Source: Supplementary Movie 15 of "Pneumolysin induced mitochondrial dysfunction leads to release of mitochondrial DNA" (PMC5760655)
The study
The authors expose human alveolar epithelial cells and living human lung tissue to Streptococcus pneumoniae or to its purified pore-forming toxin pneumolysin (PLY), and use live imaging to examine mitochondria and mitochondrial DNA (mtDNA).

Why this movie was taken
It is the toxin-treated recording in a live-cell assay for mtDNA; a separate movie shows unstimulated cells. The cells are the human alveolar epithelial line A549, given 1.0 µg/ml PLY. Red is Syto82, a DNA dye used here to visualize mtDNA. Grey (pseudocolour) is a MitoTracker dye marking mitochondria; the movie legend says MitoTracker Green, while the main text says MitoTracker Orange. Spectral confocal time-lapse, one panel. The printed clock runs from -60 s to 800 s, and the label "+ PLY" marks toxin treatment; toxin addition is presumably at 0 s, but this is not stated. The frame interval is not given. Scale bar 35 µm.

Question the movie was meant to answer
Does the distribution or intensity of the Syto82 signal, relative to the mitochondria, change after PLY is added, and if so, when and where?

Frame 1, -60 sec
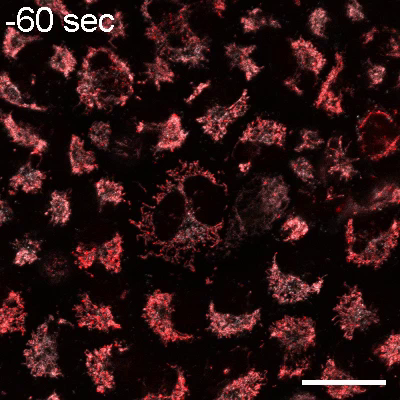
These A549 alveolar epithelial cells keep their mitochondria energised and packed around the nucleus, each organelle carrying mtDNA as compact nucleoids in the matrix, behind two membranes. The experiment will test whether pneumolysin disturbs that compartment. The toxin binds membrane cholesterol and assembles large pores; in other cells these let calcium in and potassium out, and calcium overload can depolarise mitochondria and permeabilise their inner membrane, a possible route for mtDNA to escape.

A minute before time zero, with no toxin label, the cells look intact. Syto82 closely follows MitoTracker, and in the large central cell the mitochondria form thin, branching tubules around two dark ovals, probably nuclei. Most neighbours hold denser mitochondrial clusters, partly because one optical section cuts each cell at a different height. The nuclei and cytosol stay dark although nuclei hold far more DNA, so the dye is being concentrated in mitochondria, probably because it is a cation drawn in by their negative membrane potential. Syto82 runs along the tubules as well as in brighter spots, so it may report matrix dye as well as nucleoids; a later loss could mean depolarisation as much as DNA release. Cells already differ in the balance of the dyes, one beside the central cell having little Syto82, so each must serve as its own baseline.

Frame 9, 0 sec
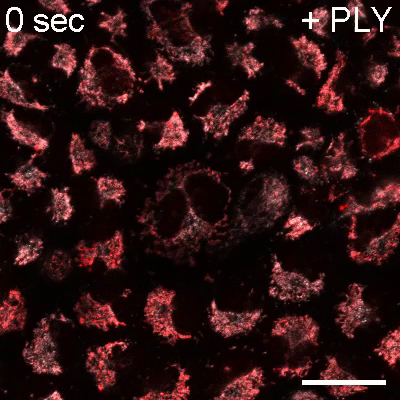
Through the untreated minute the cells hold their mitochondria steady: the central cell's tubules keep their branching pattern and Syto82 stays with MitoTracker until -10 s. The dye is therefore retained, with no sign that imaging alone depolarises the mitochondria or drives mtDNA out.

The change comes in a single step, as the "+ PLY" label appears. The central cell's peripheral tubules fade and blur in both dyes, while the rims of its two nuclei sharpen, supporting the earlier reading of the ovals as nuclei. Nuclear gaps also open in other cells, and a faint rounded cell brightens. Such opposite changes fit a shift of the optical section when toxin was added better than mitochondrial fragmentation or depolarisation. The unstimulated companion recording supports this, because its cells also dim abruptly at 0 s although they receive no toxin.

Most cells still keep Syto82 in their mitochondria, and nuclei remain dark, so there is no clear PLY effect yet. Because this frame is displaced in depth, the pre-toxin minute is the safer baseline.

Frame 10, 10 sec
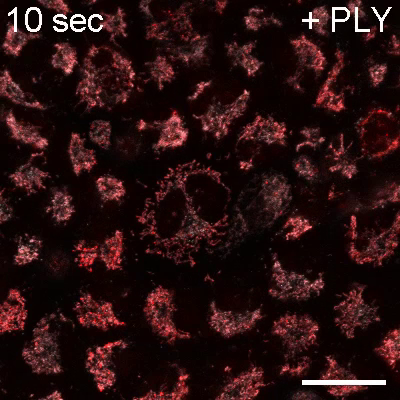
The mitochondria of the central cell are still intact and still hold both dyes: its peripheral tubules are thin, branching and sharp again, with Syto82 running along them. Fragmented or depolarised mitochondria would be unlikely to rebuild such a network in 10 s, so this supports a passing shift of the optical section at 0 s. Other cells agree, as mitochondria again cover part of the large nuclear gap in a neighbour and some rounded cells drop out of view.

The first trace of a toxin response is nevertheless here. Syto82 outside the mitochondria is about a third above its pre-toxin level, and the central cell's two nuclei have brightened by roughly 40% although they still look mostly dark. A few cells' mitochondria already carry less Syto82 relative to MitoTracker. Unstimulated cells show no such rise at this time, and defocus does not explain it now that the tubules are sharp again. The first mitochondria are therefore probably starting to let dye go, perhaps as early pores upset cytosolic ions, although this movie has no marker for toxin binding, pores or calcium. The slight dimming of many cells in both dyes fits the changed plane better than selective mtDNA loss.

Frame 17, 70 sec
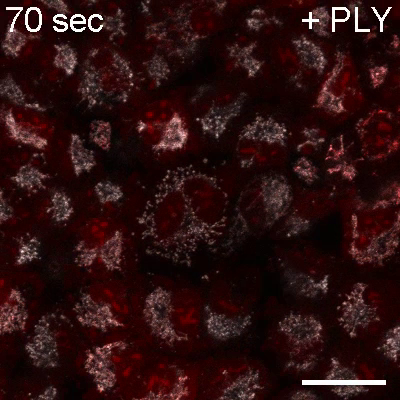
Between 20 and 70 s the mitochondria lose Syto82 cell by cell, while cytosol and nuclei gain it, turning the faint haze of 10 s into an obvious response. The first cells have lost over half their mitochondrial dye by 20–30 s, including a small cell near the central one; most follow at around 40–50 s; its U-shaped neighbour holds the dye until about 50 s, and a few cells still retain much of it. This staggering suggests each cell crosses its own threshold of pore damage. MitoTracker largely stays, so the organelles persist.

The nuclei now show bright spots resembling nucleoli, which are rich in RNA that SYTO dyes also bind. This points to free dye leaving depolarised mitochondria and binding nuclear DNA and RNA, rather than mtDNA travelling there in seconds. A companion recording at the same dose supports it, because the potential dye TMRE also falls cell by cell and by about half by 70 s. In other work the cationic DNA dye SYBR Gold likewise shifts out of mitochondria when their potential is dissipated (PMC6143240). mtDNA release may still accompany it.

The central cell's mitochondria lose most of their Syto82 by 40 s while still tubular, then become punctate by 60–70 s, so dye loss precedes visible fragmentation. Calcium overload could cause both. A dark gap opens beside the early-switching cell from about 50 s as the cells on either side of it begin to move apart, by some 5 µm at 70 s, so retraction has probably begun.

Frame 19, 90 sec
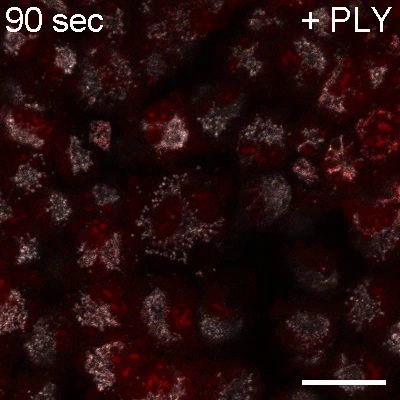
The epithelial sheet is now pulling apart on one side while the remaining charged mitochondria keep losing Syto82. Below and to the side of the central cell the dark gap widens at both 80 and 90 s, and the cells flanking it move away in opposite directions, from about 36 µm apart at 70 s to 43 µm at 90 s, while cells on the far side of the field stay put. That rules out movement of the whole field and favours real retraction. Calcium-driven actomyosin contraction or failing adhesion could explain it; in astrocytes, pneumolysin at a lower dose causes actin-dependent retraction and displacement (PMC3210454). Neither calcium, actin nor membranes are labelled here.

The staggered response continues. A star-shaped cell with thin mitochondrial processes kept its Syto82 to 80 s and begins losing it at 90 s, while its strongly stained neighbour and a small block-shaped cell still hold the dye. In the central cell, punctate mitochondria persist, but those around one nucleus largely disappear as that nuclear rim fades.

Cells beside the gap blur and dim in both dyes, probably lifting or tilting out of plane. Their fading nuclear Syto82 therefore cannot be read as DNA loss, though dye leakage through pores may contribute.

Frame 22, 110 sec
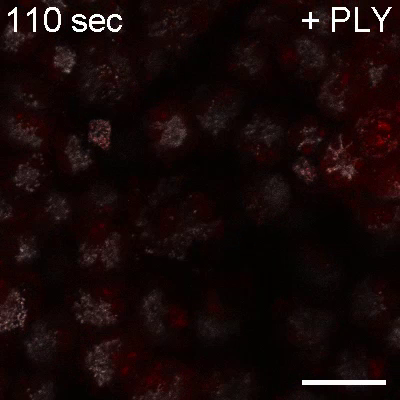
Nearly all the cells slip out of the optical section between 100 and 110 s, so their dimming cannot be read as dye or mtDNA loss. MitoTracker and Syto82 fade and blur together, and the central cell's punctate mitochondria almost vanish. Yet a small block-shaped cell nearby stays sharp and bright, which argues against bleaching or a general loss of signal. Pore-driven swelling or contraction may be shifting the sheet relative to the focus, though stage drift would look similar. The blur exaggerates how dark the gap looks, but the cells on either side of it have still moved on, to about 46 µm apart, so retraction continues.

The late-responding cells are still informative. The star-shaped cell keeps its mitochondrial processes in focus but its Syto82 drops off them between 90 and 110 s, leaving MitoTracker on the processes and a diffuse haze of dye through the cell. In its neighbour Syto82 declines on the perinuclear mitochondria while dye stands out in the nucleus, repeating the earlier redistribution. The block-shaped cell still holds most of its Syto82 in its mitochondria, probably because they remain polarised. A few specks near the central nuclei are too sparse to identify as released nucleoids.

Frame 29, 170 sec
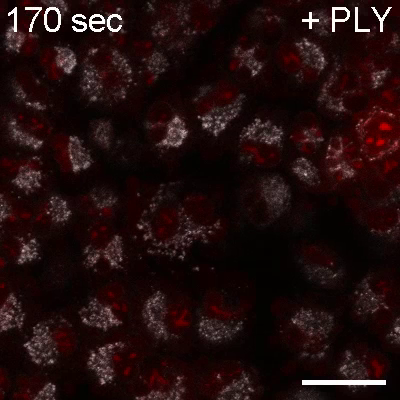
The cells return to the optical section, gradually from 130 s and most sharply by 160 s, showing that the toxin response has spread to nearly all of them. Mitochondria keep MitoTracker but little Syto82, while the dye fills most nuclei and marks nucleolus-like spots. Because this pattern is the same across cells now in focus, it is real redistribution, probably because depolarised mitochondria no longer hold the cation; whether mtDNA leaves too remains unresolved.

The central cell's mitochondria reappear as separate granules around both nuclei, so their earlier disappearance was optical, but their fragmentation has lasted, consistent with calcium-driven fission or swelling. An oval cell reappears at the far side of the dark area, some 11 µm from where it started, and the cells across the gap are now about 17 µm farther apart than before toxin. The blur exaggerated the darkness, but the separation is real and has stopped growing since about 130 s.

The late responders now follow: the block-shaped cell loses its mitochondrial Syto82 between 110 and 150 s while its MitoTracker stays bright, then leaves focus from 160 s. One strongly stained cell keeps some Syto82 at its mitochondrial rim despite bright nucleolar labelling, suggesting incomplete release.

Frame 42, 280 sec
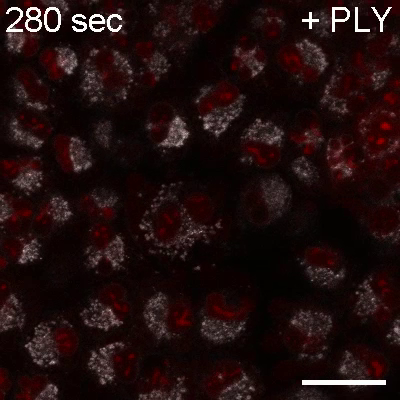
The cells have settled into a new state: depolarised, fragmented mitochondria keep MitoTracker, while Syto82 stays in nuclei and nucleolus-like spots. Nothing recharges. The central cell's mitochondria remain separate granules and take up no visible dye, so the collapse looks sustained rather than a passing dip in potential.

The last clear exception now catches up. The strongly stained cell keeps a trace of Syto82 on its mitochondrial rim until about 200 s and has lost it by 230 s, leaving faint, mostly MitoTracker-positive granules. Its nucleus dims too, by nearly 30% between 170 and 260 s, whereas nuclei elsewhere lose only about 6%, so dye probably leaks from the whole cell through PLY pores. Its star-shaped neighbour looks tinged with Syto82, but the dye is a diffuse haze that no longer follows the mitochondrial processes, so every well-resolved cell has now released its mitochondrial dye.

The nuclei look fuller at 280 s, but mitochondria sharpen with them in one step at 270 s, so refocusing explains much of that. The cells beside the dark gap hold their new positions: retraction has stopped but is not reversed.

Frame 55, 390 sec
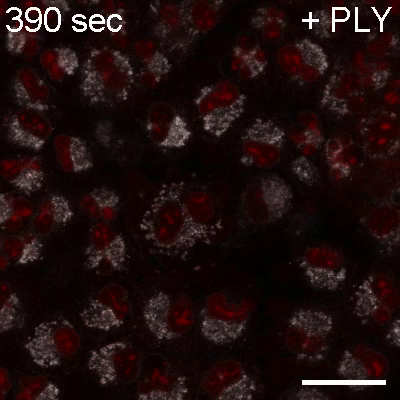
The cells remain in the collapsed state for another 110 s. Their granular mitochondria keep MitoTracker without recovering Syto82 or rebuilding tubules, so whatever failed is not being repaired on this timescale. The nuclei stay labelled, and the cells on either side of the dark gap neither return nor move farther apart.

The strongly stained cell is still emptying. Its nuclear dye falls steadily, by about a third between 280 and 380 s, and the nucleolus-like spots fade along with the haze, while nuclei elsewhere lose only about 5%, so bleaching is unlikely to explain it. Loss of dye through a permeabilised plasma membrane fits better. Its star-shaped neighbour keeps MitoTracker on its processes under a thinning, diffuse haze of Syto82. A rounded compartment poor in both dyes, outlined by a thin rim, now bulges beside its nuclear spot; it may be a membrane bleb or a swollen vesicle, either of which would fit osmotic stress from pores.

Nuclei in the central cell and elsewhere look fuller at 390 s as many cells sharpen or fade together, more likely a focus change than new dye or mtDNA arriving.

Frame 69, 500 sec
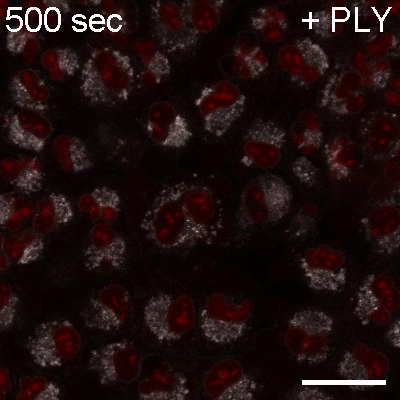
The cells stay in the collapsed state: their granular mitochondria keep MitoTracker but regain neither Syto82 nor tubules, so the potential has probably not recovered.

Nuclei look larger and sharper-edged in many cells, but the change is complete by about 400–410 s and flat afterwards. Such a sudden, field-wide step, with other cells entering or leaving view, fits a shift of the section through the layer better than slow nuclear swelling or nuclei gaining mtDNA. The nuclei stay whole and their nucleolus-like spots persist; one beside the gap shows a scalloped outline, without clear fragmentation to suggest apoptosis.

The strongly stained cell keeps losing nuclear dye, by about a quarter more, and its nuclear spots weaken with it, so leakage through pores probably continues. In its star-shaped neighbour the dye-poor, thin-rimmed compartment is now about 10 µm across and the thin mitochondrial processes give way to a compact, granular cluster. Local swelling of a bleb or vesicle could do both, though the shifted plane contributes.

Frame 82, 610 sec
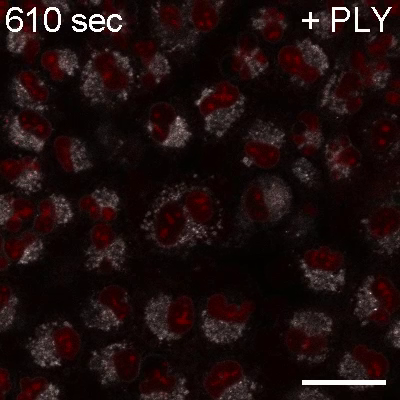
The collapsed state holds for another 110 s. In the central cell and most others, the mitochondria stay granular and MitoTracker-positive without regaining Syto82, and nuclei keep their shape and labelling. Neither the potential nor the tubular network is visibly being rebuilt, and the cells neither burst nor condense their nuclei.

The clearest change is in the star-shaped cell. The large dye-poor compartment beside its nuclear spot shrinks and is gone by about 570–610 s, after which Syto82-labelled nuclear material occupies more of that side of the cell. A bleb or vesicle may have collapsed or moved out of plane. Its mitochondria keep MitoTracker in a compact cluster, while the remaining diffuse Syto82 thins out.

Its strongly stained neighbour loses more of its nuclear haze, by about a quarter, and more of its mitochondrial granules, but its two round nucleolus-like spots stay nearly constant. Dye bound to nucleolar RNA therefore seems to persist as free dye leaks away.

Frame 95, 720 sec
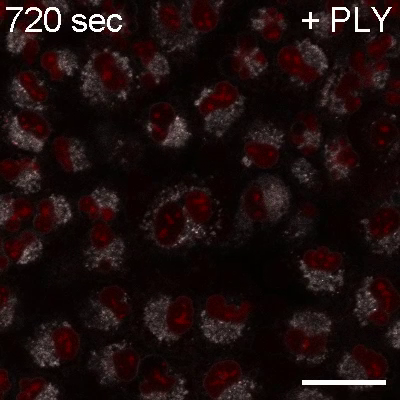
The cells have essentially reached a steady state. Between 610 and 720 s their granular mitochondria keep MitoTracker without regaining Syto82, nuclei and nucleolus-like spots stay labelled, and the cells around the dark gap hold position. The central cell's outer granules thin and soften while its nuclei barely change, more like a slight shift of the section than mitochondrial loss.

The star-shaped cell changes little, with MitoTracker in its mitochondria and only faint diffuse Syto82 around them. Its strongly stained neighbour keeps its two nuclear spots at a nearly constant level, while its last free haze continues to thin.

This plateau sharpens the mtDNA question. Syto82 evidently binds nuclei without a membrane potential, so nucleoids still in the matrix might be expected to show as spots, yet almost none do. That is compatible with mtDNA loss, but nuclear DNA and RNA could simply outcompete nucleoids for scarce dye, and no distinct Syto82 spots appear in the cytosol to show mtDNA outside the organelles.

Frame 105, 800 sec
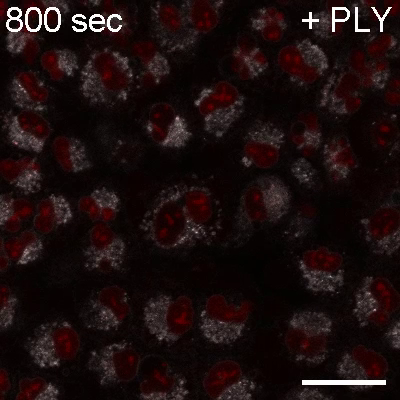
The cells do not visibly change over these last 80 s. Their granular mitochondria keep MitoTracker without regaining Syto82 or rebuilding tubules, and the labelled nuclei hold their shape, so the plateau is stable. Without recovery, bursting or nuclear condensation, the cells look durably injured, though nothing here tests whether they are still alive. A few tiny Syto82-tinged specks persist at the edge of mitochondrial clusters; they could be retained nucleoids or trapped dye.

The movie therefore gives a clear answer on distribution: Syto82 starts to appear in cytosol and nuclei about 10 s after time zero, leaves the mitochondria of most cells by 70 s, one cell after another, and is gone from the slowest well-resolved cell by about 230 s. Unstimulated cells in the companion recording keep most of it in their mitochondria to 800 s, so the toxin is the likely cause. Pore-driven ion imbalance followed by depolarisation probably explains most of this. mtDNA release remains possible but unproven here, since the dye relocates readily to other nucleic acids; a DNA-specific, potential-independent label, or mtDNA measured outside the mitochondria, would separate the two.

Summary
These A549 cells begin with tubular mitochondria that hold both dyes around Syto82-dark nuclei, and they stay that way through the pre-toxin minute. The "+ PLY" label appears at 0 s, with a brief focus shift that unstimulated cells also show. By 10 s Syto82 is faintly rising in cytosol and nuclei, and between 20 and 70 s mitochondria lose it cell by cell. MitoTracker largely stays, so the organelles persist. The central cell loses most mitochondrial Syto82 by 40 s and is granular by 60–70 s. PLY pores probably upset calcium and potassium balance and depolarise mitochondria, freeing the cationic dye to bind nuclear DNA and nucleolar RNA, though neither ions nor potential were measured in this movie. From about 50 to 130 s cells on one side of the layer move apart by some 17 µm. Nearly all cells leave focus at 100–110 s and return by 160 s with the response widespread. Late cells follow, a block-shaped one by 150 s and the slowest well-resolved one by about 230 s; that last cell then slowly loses nuclear dye as well. Nothing visibly recovers by 800 s: mitochondria stay granular and nuclei stay whole.

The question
The movie clearly shows a change in distribution. Syto82 follows mitochondria from -60 to -10 s, begins to appear outside them at 10 s, leaves them in most cells between 20 and 70 s, and marks most nuclei by 170 s; the 500 and 800 s frames show the stable end state. Mitochondrial intensity falls relative to MitoTracker, but absolute intensities are less secure because focus shifts at 0, 100–110, 160, 270 and 390–400 s. The unstimulated companion movie keeps most Syto82 in mitochondria and its nuclei dark to 800 s, so imaging alone does not explain the change. Whether mtDNA itself leaves is answered only in part: near-absence of nucleoid-like spots is compatible with release, and a later study credits PLY-exposed alveolar cells with releasing mtDNA within microvesicles (PMC8100145). Here, however, dye relocation after depolarisation explains most of the pattern, and no distinct cytosolic mtDNA is seen. In companion recordings at the same dose, TMRE loss follows a similar early time course, whereas the calcein signal used to report permeability-transition pore opening is half lost only at about 100 s. Across separate fields, this suggests dye loss tracks potential more than pore opening.

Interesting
First, neighbouring cells respond up to minutes apart: the time to lose half the mitochondrial Syto82 runs from about 20 s to about two minutes. They could differ in pore number, membrane repair or calcium handling. I am confident of the stagger, not its cause. Fluorescent PLY with a calcium reporter, at several doses, would test it.

Second, the central cell's mitochondria lose Syto82 before they visibly fragment. Fragmentation may therefore follow depolarisation, through swelling or fission. Confidence is moderate, from one well-resolved cell. TMRM with a matrix fluorescent protein, imaged faster in 3D, with DRP1 or permeability-transition inhibitors, would separate these.

Third, a gap opens as flanking cells move apart, from about 30 to 47 µm between 50 and 130 s, and they largely stay apart to 800 s while cells elsewhere hardly move. Contraction or failing adhesion could weaken an alveolar barrier; in astrocytes pneumolysin causes actin-dependent retraction (PMC3210454). I am fairly confident of the displacement, less of its cause, because membranes are unlabelled. A membrane label, z-stacks, myosin inhibition and electrical resistance measurements would test it.

